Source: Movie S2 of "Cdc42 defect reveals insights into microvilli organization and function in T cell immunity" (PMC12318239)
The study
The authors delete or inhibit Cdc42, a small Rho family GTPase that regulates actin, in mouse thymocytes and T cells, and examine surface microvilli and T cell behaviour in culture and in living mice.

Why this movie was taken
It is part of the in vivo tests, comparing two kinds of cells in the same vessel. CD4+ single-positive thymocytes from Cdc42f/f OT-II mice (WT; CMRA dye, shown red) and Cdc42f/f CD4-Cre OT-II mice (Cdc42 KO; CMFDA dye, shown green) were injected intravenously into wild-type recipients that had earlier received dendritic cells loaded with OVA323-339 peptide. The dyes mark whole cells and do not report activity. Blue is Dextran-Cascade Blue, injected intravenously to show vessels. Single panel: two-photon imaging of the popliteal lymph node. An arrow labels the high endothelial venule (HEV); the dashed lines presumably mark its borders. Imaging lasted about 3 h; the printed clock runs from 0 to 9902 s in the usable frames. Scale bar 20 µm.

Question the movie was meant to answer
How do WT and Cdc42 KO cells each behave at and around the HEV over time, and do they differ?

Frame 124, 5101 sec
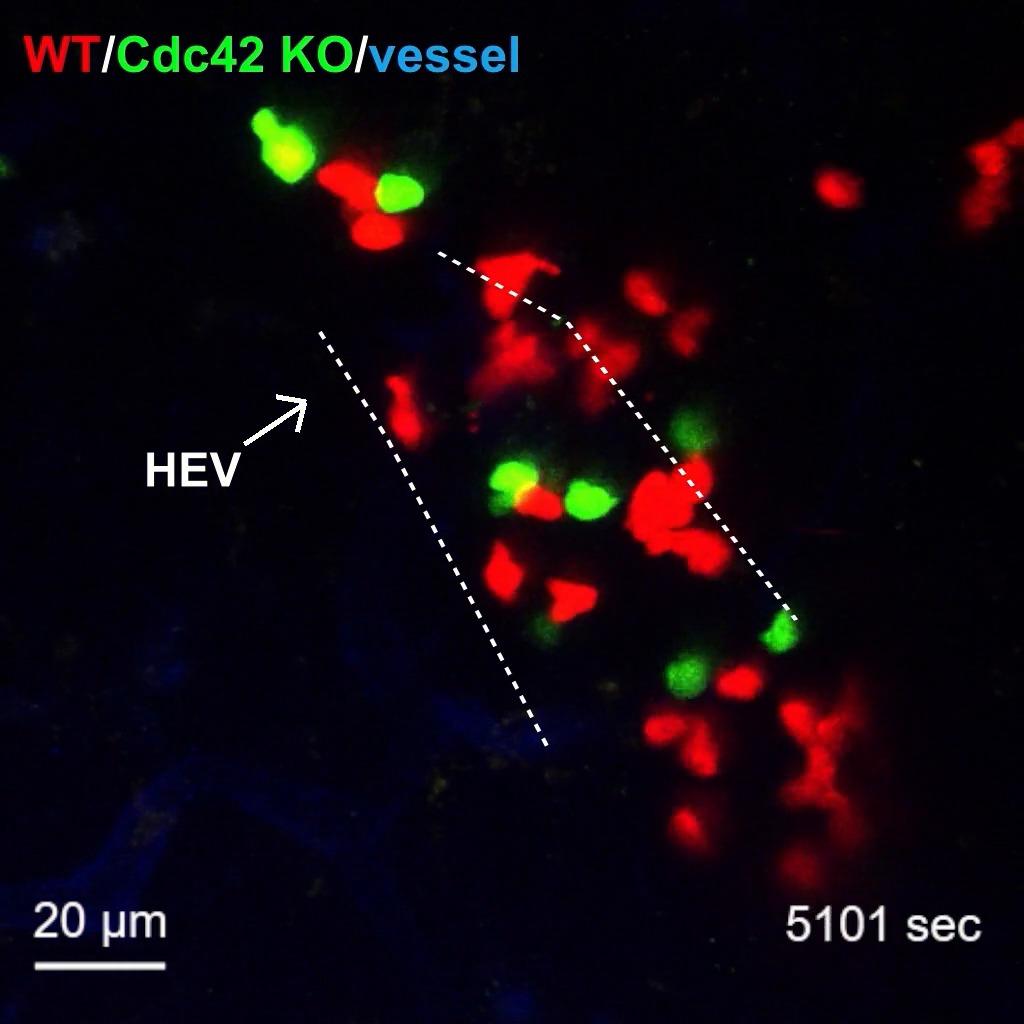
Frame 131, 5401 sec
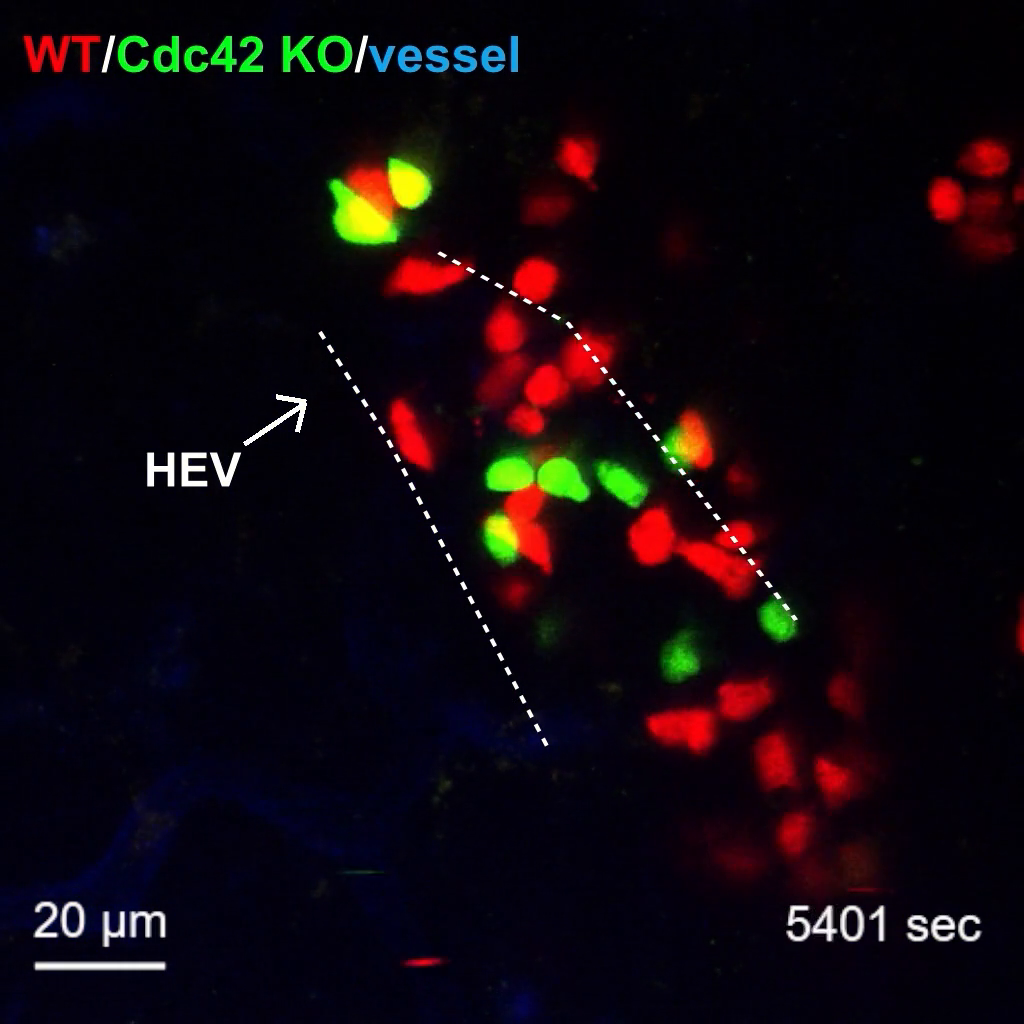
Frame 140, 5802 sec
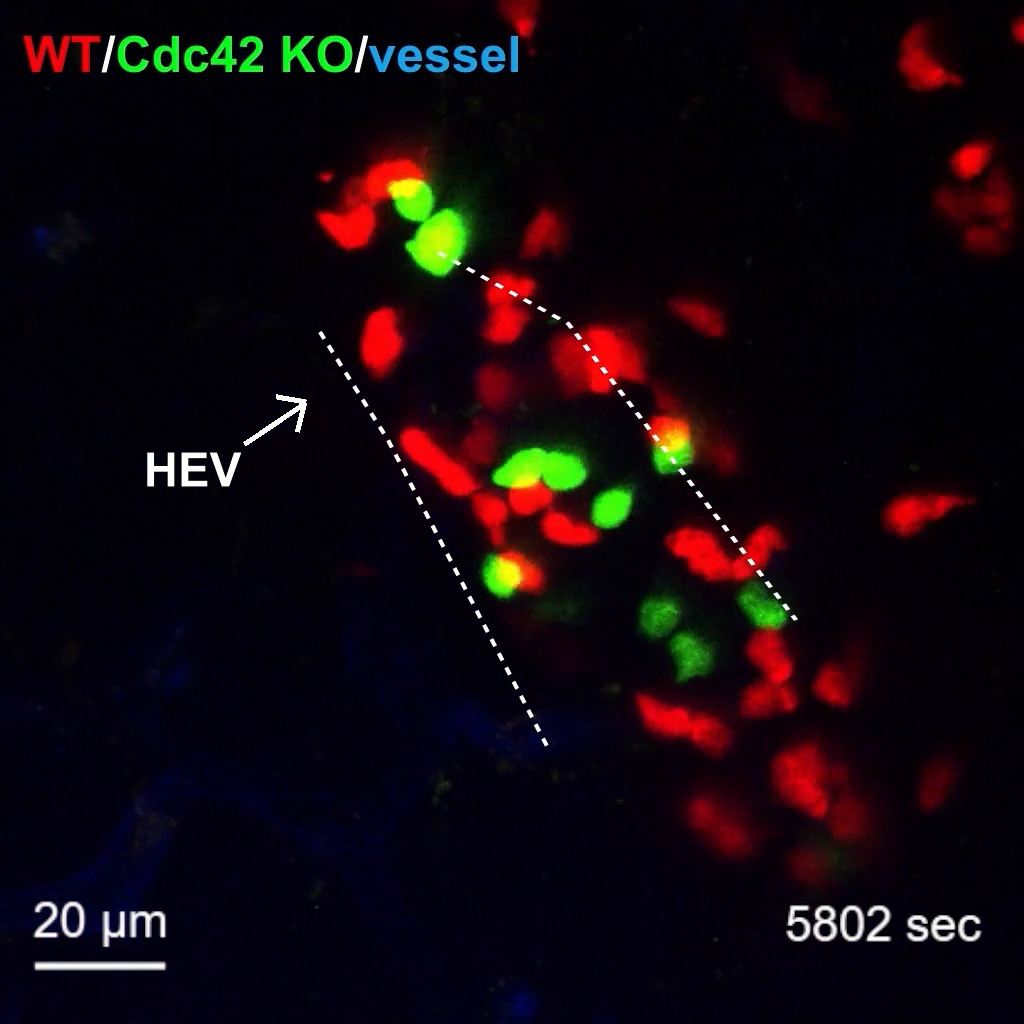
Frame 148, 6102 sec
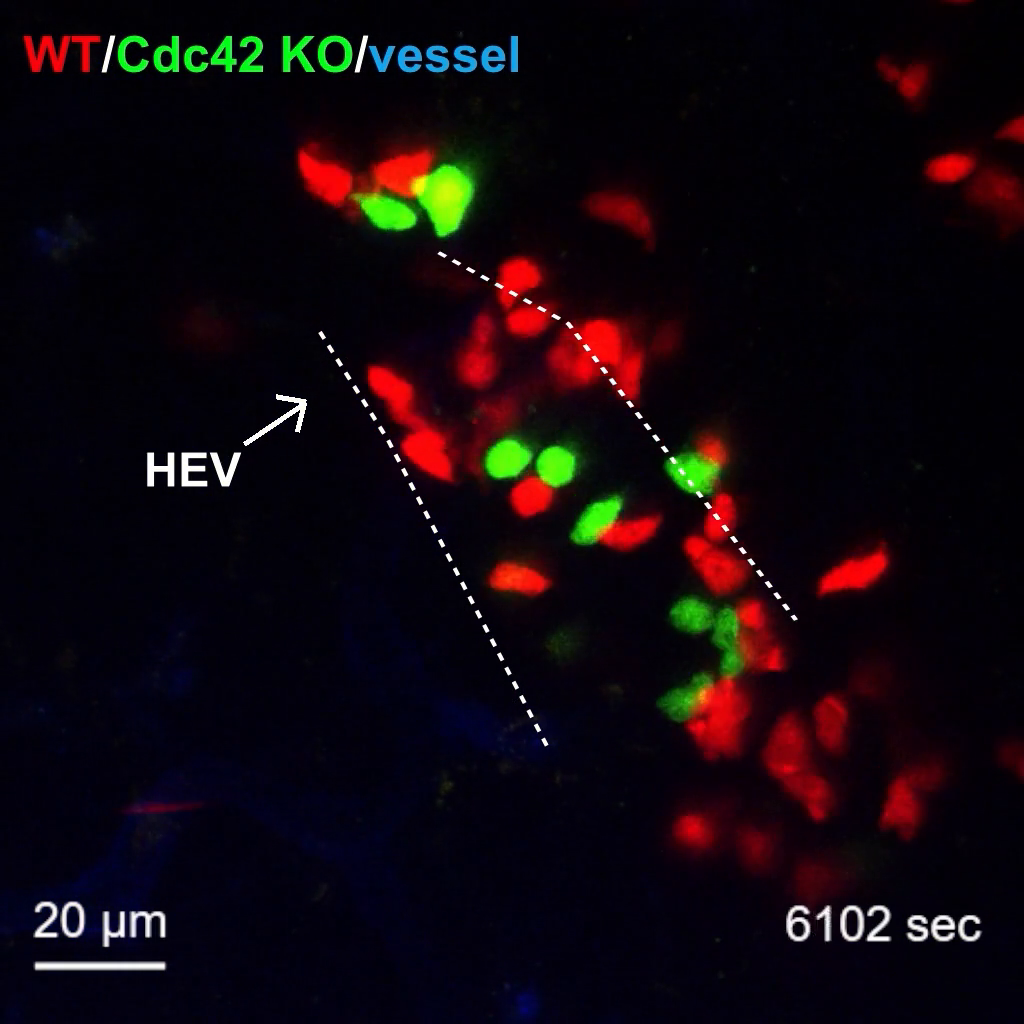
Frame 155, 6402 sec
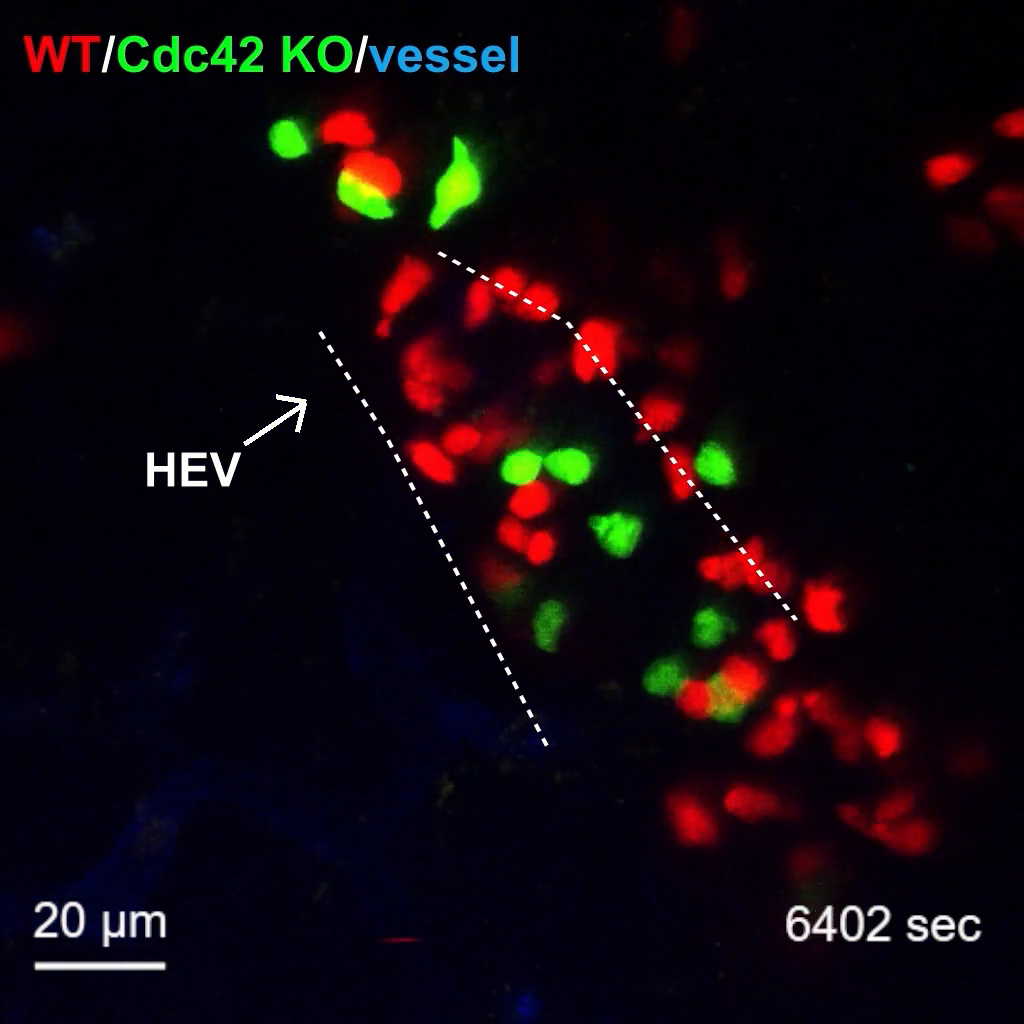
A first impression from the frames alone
Genotypes look radially sorted: Cdc42 KO cells hold the vessel's midline while WT cells line the walls. Seen: from about 5000 to 6500 s, three or four bright KO cells sit side by side near the HEV midline, often touching. Many WT cells form two bands near the left and right borders, most clearly at 6202 to 6502 s. KO cells are the minority, so repeated KO-KO contact in the centre is notable. Inference: KO cells may stay in the lumen or in endothelial pockets (HEV pockets have been described elsewhere) while WT cells reach the wall, which would place the defect at entry into or passage through the wall. In a projection, the midline could equally be the upper or lower wall, and several WT cells also lie centrally. The notes describe KO stalling but not this arrangement.

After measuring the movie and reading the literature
Central mutant-cell cluster, but sorting is not shown
A few long-lived Cdc42-lacking T cells do sit near the middle of this lymph-node vessel, but counted cell by cell about one in three of both mutant (3 of 9) and normal (9 of 28) cell tracks lie in the middle third, so the movie does not show that the two kinds are sorted.

High endothelial venules are the vessels through which lymphocytes leave blood for a lymph node. The first reader saw Cdc42-deficient cells (green) grouped in the middle of one such vessel and wild-type cells (red) along its walls, and proposed a block at entering the wall. The deciding test, where each cell lies in depth, cannot be run: the movie is a flat projection without wall labels.

The green group is there. From 5001 to 6502 s three or four bright KO cells sit side by side near the middle, and they are largely the same cells throughout. But 3 of 9 KO tracks and 9 of 28 WT tracks have their mean position in the middle third, the same proportion. Other KO cells sit near the left side or on the right border. With every track counted equally, relabelling gives as large a difference 39% of the time, and KO cells do not neighbour each other more than expected (p=0.22).

Some measurements go the other way. Weighting tracks by how long they last, KO cells are nearer the midline (0.179 against 0.261 vessel widths), with p from 0.05 to 0.13 depending on the version. Later windows reach p=0.02 to 0.05 in some weighted versions, with a middle-third share of 0.56 against 0.18 after 8010 s. The same long-lived KO cells recur there, and equal weighting removes the difference after 8010 s (p=0.46). Two of three cluster cells do stay mostly inside the vessel, while one moves to the right border by about 8000 s.

Full sorting would have been detected, but a shift of 0.10 widths would be missed about half the time. So strong sorting in this projection is unlikely and a small bias is open. The upper vessel, where the red wall bands look clearest, contains no KO cells in the window, which makes the contrast look stronger. After correcting a 7 um drift, time-zero dextran is about equal beneath KO and WT cells where the central cells lie, though higher under KO in the sparse lowest part. The CASIN movie does not repeat the pattern when cells are tracked (p=0.30-0.65).

The paper reports fewer adherent and fewer extravasated KO cells, and poor adhesion and polarity on ICAM-1, but nothing on position across the vessel. If a small bias exists, fewer KO cells reaching the edges would suffice; that is inference. HEV pockets and crossing hot spots are known but not shown here. For this one vessel I judge the sorting unproven.

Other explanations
(1) A modest real bias following from the reported defect (about 22%): WT cells that cross add detections at and beyond the edges, KO cells stay inside. For: Fig. 7A counts fewer extravasated KO cells; outside the right border 42 WT and 14 KO detections; duration-weighted p=0.02-0.06 in places. Against: equal-track p=0.39 in the window, and 0.47 for 5000-10000 s. 
(2) KO cells specifically held in the lumen or HEV pockets (about 5%). For: two of three cluster cells persist inside for over 4000 s by automated tracks; the lowest stratum has more dextran under KO (50.5 vs 35.2). Against: dextran about equal in the strata with the central cells (74.3 vs 72.0; 43.4 vs 44.1); a projection cannot separate lumen from roof or floor; S5 does not repeat it. 
(3) Drift, repeated frames or segmentation as sole cause (about 3%): drift is steady in the window, duplicates removed; touching red cells are under-split.

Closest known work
Nearest: PMC9715433 (opened): 3D intravital imaging of popliteal HEVs separates lumen, endothelium, perivascular channel and parenchyma and finds crossing hot spots; same organ and same question of location, no Cdc42, and with the labels this movie lacks. PMC8487881 (opened): review; lymphocytes accumulate transiently in HEV pockets; no genotype sorting. PMC8024898 (opened): loss of the Rho GAP ARHGAP45 impairs naive T and B cell entry across HEVs; no lateral sorting in the passages read. PMC7417590 (opened): Cosmc-deficient B cells roll and stick but are inferred to fail to transmigrate. PMC4686857 (opened): Rap1-deficient T cells roll more but do not accumulate on HEVs. Left as new if real: Cdc42-dependent sorting across the vessel, not found in my searches and not shown here.

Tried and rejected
Label shuffling by track, weighted by duration and unweighted, plain and matched along the vessel; middle-third share; neighbour counts; several windows and subregions; cells outside the borders in or out; axis shifts; implanted sorting. Mixed: some weighted tests p<0.05, no equal-track test in checks below 0.058. Time-zero dextran as a lumen proxy, with drift correction. Movie S5 by snapshot and by track. KO median step 1.36 against 2.07 um per 100 s for WT, not relied on, as segmentation jumps inflate WT steps in dense clusters. Long tracks in dense areas were not all checked by eye.

